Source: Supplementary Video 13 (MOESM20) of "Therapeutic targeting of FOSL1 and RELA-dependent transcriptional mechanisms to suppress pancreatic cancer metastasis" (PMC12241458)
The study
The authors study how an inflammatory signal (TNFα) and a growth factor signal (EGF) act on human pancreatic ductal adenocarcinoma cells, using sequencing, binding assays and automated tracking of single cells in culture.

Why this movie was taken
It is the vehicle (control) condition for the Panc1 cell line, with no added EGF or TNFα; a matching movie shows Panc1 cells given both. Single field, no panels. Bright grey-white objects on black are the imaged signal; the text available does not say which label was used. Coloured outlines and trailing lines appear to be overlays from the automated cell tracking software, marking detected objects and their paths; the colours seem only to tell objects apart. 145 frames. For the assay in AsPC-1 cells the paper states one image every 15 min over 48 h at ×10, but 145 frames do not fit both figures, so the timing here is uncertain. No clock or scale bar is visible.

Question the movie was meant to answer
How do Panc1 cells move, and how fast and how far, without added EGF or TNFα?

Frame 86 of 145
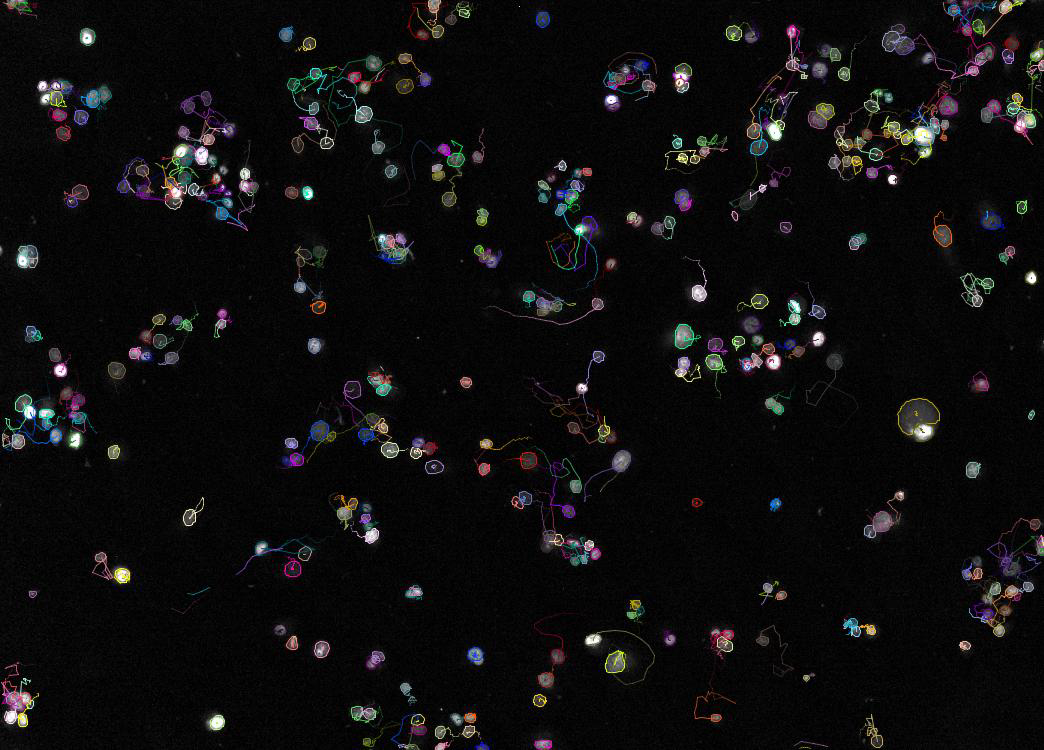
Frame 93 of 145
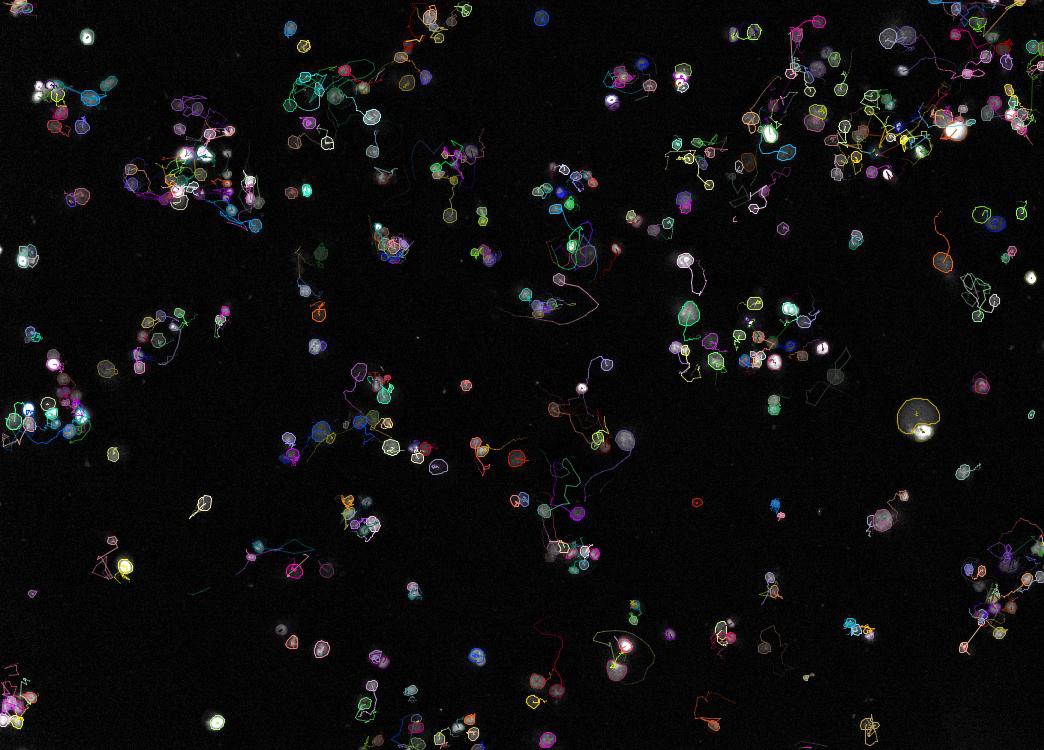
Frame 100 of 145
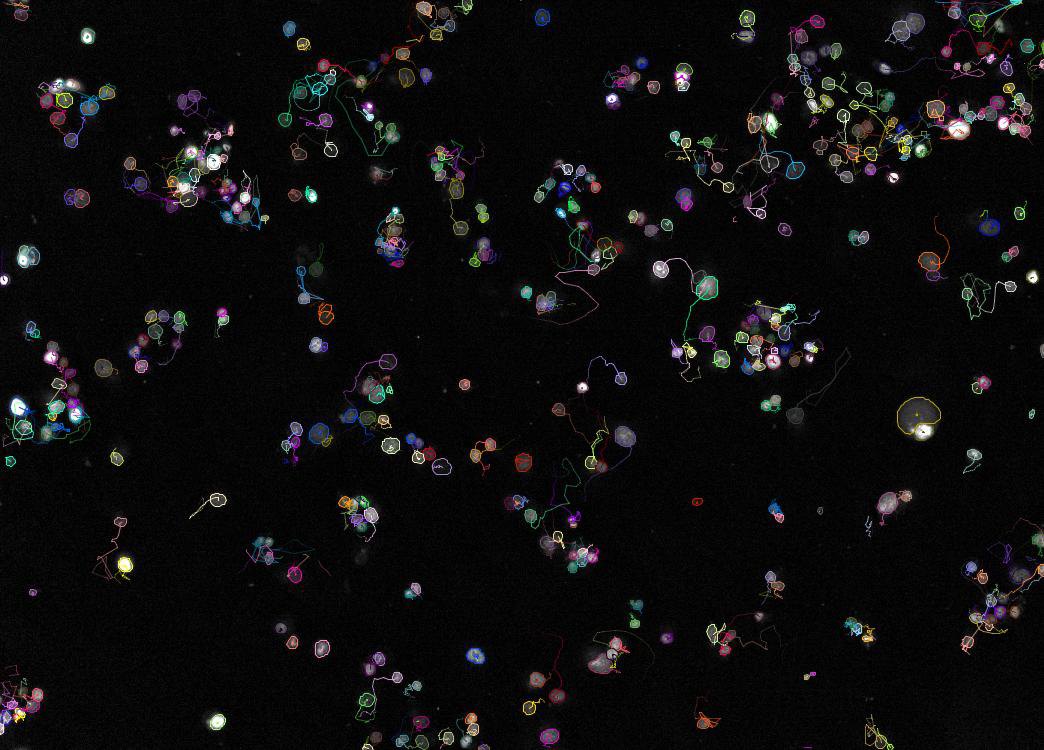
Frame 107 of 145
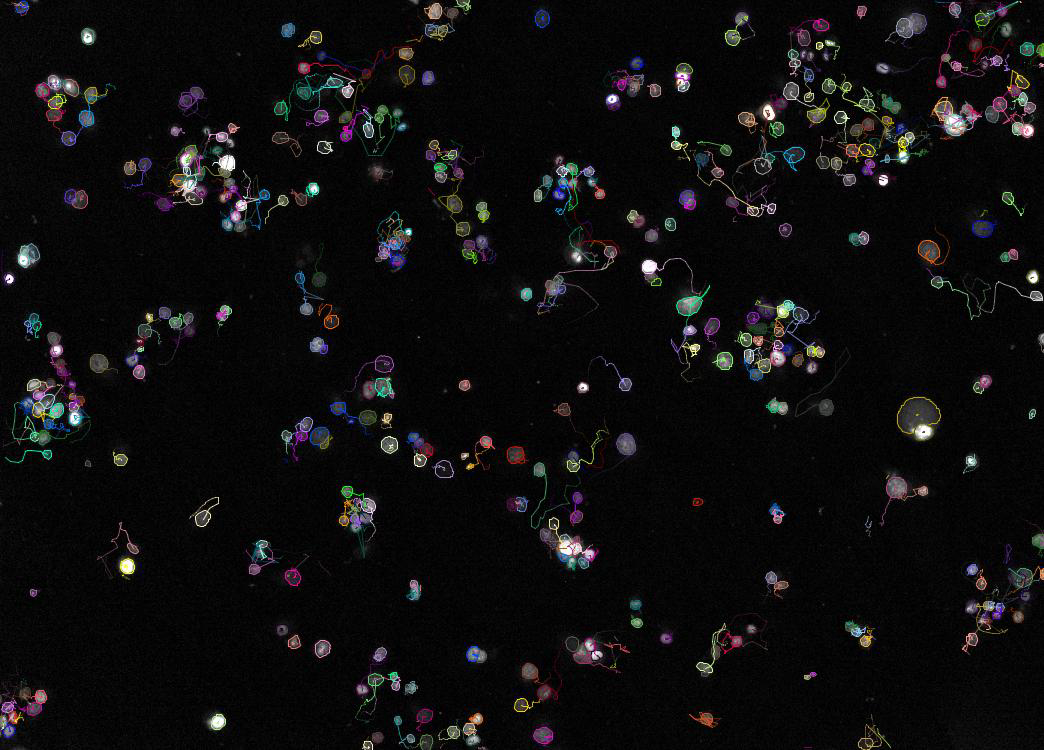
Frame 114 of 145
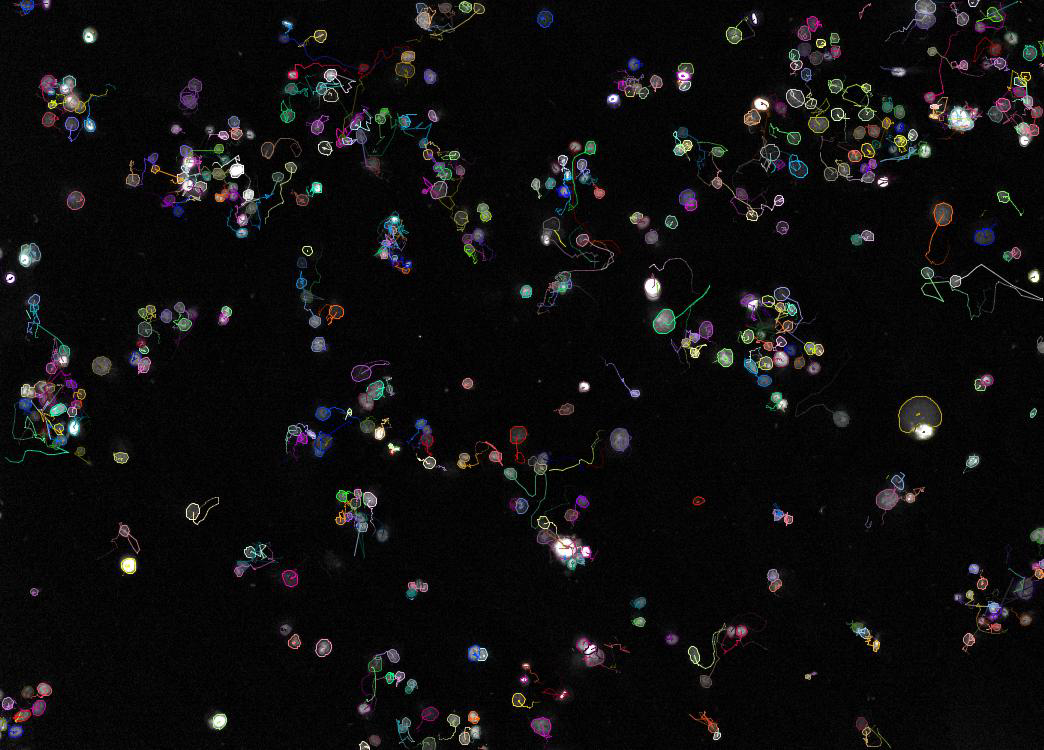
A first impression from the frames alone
Two neighbouring cells divide three ways within a few frames of each other. Seen: a large dim nucleus collapses to a three-armed figure and becomes three bodies by frame 95. A very bright neighbour becomes three-lobed at frame 95 and three bodies at frame 98. All six products stay separate and swell, which fits nuclei re-forming and not apoptotic debris. Known: extra centrosomes, often after tetraploidy with defective p53, favour tripolar spindles. Inference: two events so close in space and time could mean the cells are related and share extra centrosomes or ploidy after an earlier failed division. Coincidence or a local stress is also possible. The background does not mention multipolar division.

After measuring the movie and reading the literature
Two nearby cancer cells each split in three
Two pancreatic cancer cells in one loose cluster each divide into three instead of two, about three frames apart; this cell line is already known for such divisions, and whether the two events are linked cannot be told from this movie.

The claim that matters, that the two cells share extra centrosomes or ploidy, cannot be tested here: the movie carries only a nuclear dye and starts when both cells already exist. What can be tested is whether two cells truly divide in three. They do.

Cell A, a large dim nucleus, condenses at frame 93, is three-armed at 94 and is three bodies at 95. The products hold similar shares and together about the parent's last signal. Cell B, very bright, gives three bodies at 98. Its earlier 'lobes' are partly a dark track tail, but its signal is roughly conserved, its products are alike in brightness, and all three remain at frame 144. Signal balance is rough support only, since ordinary divisions scatter from 0.54 to 1.13.

The description needs narrowing. The cells are about 67 pixels apart with nuclei between. In A, two of three nuclei come together and form one broad, fading body from frame 106. This could be a shared cytoplasm after incomplete cleavage, overlap or death.

How common is this? I viewed 322 automatic candidates and first scored five three-way divisions. A frame-by-frame check removed two: one was two neighbouring two-way divisions, the other probably a two-way division over another nucleus. A third is three-armed but re-clumps. That leaves 3 of 85, two of them A and B. The parent-size comparison made with the first five is void.

Are the two linked? Both are separate nuclei at frame 1 and neither divides for 92 frames, so any common parent is earlier. Shuffling labels gives such a close pair in 0.5% (two labels), 1.6% (three) or 5.3% (five) of trials; looser limits raise this to 1-12%. These values lean against pure chance, but the limits were chosen after the pair was seen and missed tripolar events would weaken them. I keep coincidence as more likely than not.

In treated Panc1, no unambiguous case was seen, but only about ten divisions were legible; AsPC-1 was unreadable. No statement about treatment or other lines follows.

The paper reports tracks and speed only, including the Panc1 panel in Fig. S2F. The phenomenon is known: about 20% of control Panc1 mitoses have multipolar spindles, and spontaneous tripolar division with surviving progeny is described in MCF10A. Extra centrosomes are thus the likely cause by literature, not by this movie. What remains is one close pair: genuine, ordinary in kind, unexplained in pairing.

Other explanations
1. Related cells sharing extra centrosomes or ploidy. For: nearby separate nuclei (about 43 px) at frame 1, neither divides until 93-98; shuffle values of 0.5-5%. Against: no common parent in the movie, very unequal dye signal; untested. About 0.2.
2. Local or dye/light stress. For: live DNA dye used (Nuclight Red). Against: field-wide stress would not single out two cells; neighbours divide in two. About 0.1; untested.
3. Overlay or neighbouring nucleus counted as third body. This did explain two of my own extra cases. Against it for A and B: no overlapping nucleus beforehand, three arms in A, signal roughly conserved, three similar products. <0.05.
4. Apoptotic fragments. Against: products round up, B's last 46 frames. <0.05; A's later fading may be death.
5. Larger (tetraploid) parents. My area test (p=0.12) used five cases, two since rejected, so it is void; A alone is large (202 px against a median of 122), B was measured after condensation. Untested.

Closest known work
Nearest: PMC9270500 (passages opened). About 20% of control Panc1 mitotic cells have multipolar spindles, consistent with earlier reports of amplified centrosomes in Panc1. Same line and phenotype; differs in fixed spindle staining; its live H2B imaging measured mitotic duration. Left over here: only two closely placed and timed events, one with two of three nuclei coming back together.
PMC7536414 (passages opened): PANC-1, 7.3% multipolar spindles after Cdc6 depletion; perturbed.
PMC13325660 (passages opened): spontaneous tripolar mitosis, about 1-2% in MCF10A, 99.4% survival; other line.
PMC3208627 (passages opened): multipolar division of induced tetraploid, p53-defective cells.
PMC13267767, PMC6721694 (abstracts only): multipolar divisions after genome duplication or heat stress.

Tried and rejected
Shared parent inside the movie: rejected, separate nuclei from frame 1. Splice, drift or brightness step: none. My earlier count of five tripolar divisions: cut to three. Parent-size test: void after that cut. Signal balance in ordinary divisions varies 0.54-1.13, so it is only a rough support for A and B. Fixed-threshold areas for B did not separate touching nuclei. Treated Panc1 as comparison: too few legible divisions. AsPC1 vehicle: likewise.

